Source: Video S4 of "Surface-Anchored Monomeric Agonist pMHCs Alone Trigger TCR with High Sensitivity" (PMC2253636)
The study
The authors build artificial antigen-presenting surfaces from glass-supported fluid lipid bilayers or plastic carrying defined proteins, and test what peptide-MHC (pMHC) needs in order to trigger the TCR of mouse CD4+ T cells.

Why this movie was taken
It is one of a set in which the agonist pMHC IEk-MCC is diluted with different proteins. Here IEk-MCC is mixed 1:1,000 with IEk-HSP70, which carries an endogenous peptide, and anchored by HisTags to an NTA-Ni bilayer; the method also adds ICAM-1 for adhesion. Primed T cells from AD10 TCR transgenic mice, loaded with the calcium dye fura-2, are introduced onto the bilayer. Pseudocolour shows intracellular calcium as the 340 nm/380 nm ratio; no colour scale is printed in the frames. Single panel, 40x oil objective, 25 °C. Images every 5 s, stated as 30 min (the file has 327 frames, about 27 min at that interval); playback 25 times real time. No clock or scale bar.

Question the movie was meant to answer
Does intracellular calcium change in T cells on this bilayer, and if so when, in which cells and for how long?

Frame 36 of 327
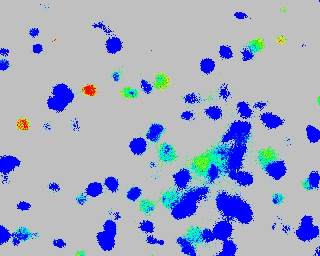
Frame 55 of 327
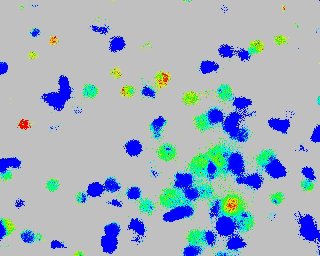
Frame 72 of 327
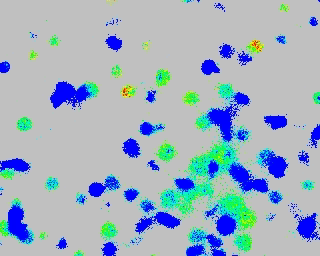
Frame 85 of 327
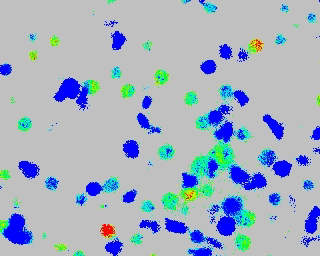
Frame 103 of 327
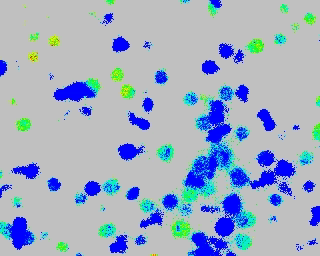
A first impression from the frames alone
Early responders stay rounded and almost in place long after calcium returns to rest. Several cells that fluxed early occupy nearly the same positions in frames 55, 131, 229 and 327 and remain compact, although most reach sustained rest well before the end. The middle responder below the clump and the isolated responder left of it barely shift. The calcium-linked stop signal from established knowledge would predict renewed crawling after calcium falls. Here arrest appears to outlast calcium in many cells, perhaps through LFA-1 adhesion, a stable contact, or calcium-independent signalling. This qualifies the notes' statement that quiet cells stay motile: that holds for only some cells. Some cells that never flux are also stationary, so the link to earlier signalling is unproven.

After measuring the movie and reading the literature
Many T cells stay parked after calcium falls
Most tracked T cells that gave a calcium response to antigen stayed round and nearly in place for minutes after the signal faded, unlike neighbours with no recorded response, although they loosened slowly and the movie cannot prove that the signal caused the stop.

When a T cell recognises antigen it usually stops crawling, rounds up and raises calcium. Does it go back to crawling once calcium falls? The first reader thought many responders here do not. Tracking agrees for most tracked cells in this movie, but the cause is untested.

First, what is missing. TCR blockade, agonist removal, adhesion imaging and calibrated calcium cannot be had from the movie. A pooled comparison that might have shown extra arrest on agonist did not reach significance: 45/101 cells still, against 34/107 on the no-agonist bilayer (p=0.064); S3 is similar (p=0.056) and S1 shows nothing (p=1). So the movie may partly be sorting cells: firm adherers flux and stay, loose ones do neither.

What is seen. The calcium score reads zero in the control. After returning to the lowest colour bin, 26/33 responders moved less than 1.5 px per minute, against 19/68 cells with no recorded flux and 34/107 control cells. They also stayed rounder, 0.83 against 0.74. The difference survives changes in threshold and restriction to isolated, size-matched or late cells. A test that does not rely on tracking agrees at 3 minutes (27/45 against 20/74) and 6 (18/42 against 15/74), but not significantly at 12 (9/27 against 7/47). One named responder below the clump wandered 13.5 px.

The state is not frozen. Within rest, 20/27 responders moved faster in the last third than the first (1.04 to 1.44 px per minute, p=0.022), though none of 27 doubled to above 2.5. S3 repeats the result (25/40 against 16/50). S1 is weak (13/32 against 16/61, p=0.17) with partial restart.

Against pure sorting, responders were not slower than others before fluxing in any of the three movies, although that period includes landing. I therefore favour a signalling-triggered stop that outlasts bulk calcium, at about 55%, with sorting at 20%. 'Rest' is a colour floor; Fig 2D shows most traces of this condition near baseline by about 1,200 s, so late rest is probably real. LFA-1, lingering TCR contact, cytoskeletal change and the sticky lipid cannot be told apart.

The passages and figures I examined in the paper do not report motility. The nearest known result is close: brief anti-CD3 stimulation suppresses T cell polarity and migration on ICAM-1 for up to two hours after removal, through Rac. What is left is a per-cell pairing with calcium on sparse monomeric pMHC, a modest extension.

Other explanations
1. Sorting: cells that adhere firmly are the ones that both flux and stay; no stop is caused (about 20%). For: pooled agonist populations are not significantly stiller than null S2, and no-flux cells in main and S1 are faster than null cells in one comparison (2.50 and 2.69 vs 1.99 px/min, p=0.03 and 0.0015), as sorting predicts; no-flux vs null was not different in the a check counts (p=0.62, 0.49, 1). Against: before fluxing, responders were not slower than others (6.92 vs 3.99; 3.72 vs 4.10; 4.20 vs 3.46), though this period includes landing. 
2. Residual calcium below the blue bin holds the stop (about 12%). For: blue is the scale floor; cannot be tested in these cells. Against: Fig 2D near baseline late; effect persists at frames 220 onward in main and S3 (isolated p=0.004, 0.015), not S1 (p=0.11). 
3. Tracking bias (about 5%). Against: site occupancy still separates groups at 3-6 min in main and S3. For: not significant at 12 min in any movie, nor at 3 min in S1 (p=0.12). 
4. Crowding (about 5%). Against: isolated cells in main and S3; S1 isolated p=0.078. 
5. General settling (about 3%). Against: no-flux cells stay mobile. Settling does contribute to the early slowing of all cells.

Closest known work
PMC2928276 (opened, passages) is nearest: transient anti-CD3 activation inhibits T cell polarity and migration on ICAM-1 for up to 2 h after stimulus removal, via Rac1, ERM and stathmin. Same: the stop outlasts the trigger and polarity is lost. Differs: antibody, multiple protrusions rather than compact shape, stimulus removed, no per-cell calcium in the passages read. What is left as new: pairing of calcium decay and continued arrest in the same cells on sparse monomeric pMHC, 26/33 cells in one movie. 
PMC4459086 (opened, passages): lower intrinsic motility for days after in vivo activation. 
PMC5775504 (opened, passages): calcium, arrest and spreading aligned on anti-CD3 spots, arrest half-lives of about 1 h or more; not analysed after calcium decay in the passages read. 
PMC5747518 and PMC7049817 (openings only): calcium episodes coincide with pauses; arrest and synapse symmetry.

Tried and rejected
The first calcium score counted pale edge pixels as active, even in the control; replaced by a hue score that reads zero there. The first site-occupancy test used wrong columns and is void; corrected in a check. A check printed nothing; rerun as a check. Pre-flux speed alone was rejected as the baseline because all cells slow in the first 3-5 min; no-flux cells and S2 were used. The pooled test against S2 was run to exclude sorting and did not exclude it. S5-S13 not opened: different surfaces, Mn2+, attached cells or short recordings. Tracks break in clumps, so some 'no recorded flux' tracks may be responders; this shrinks the difference.

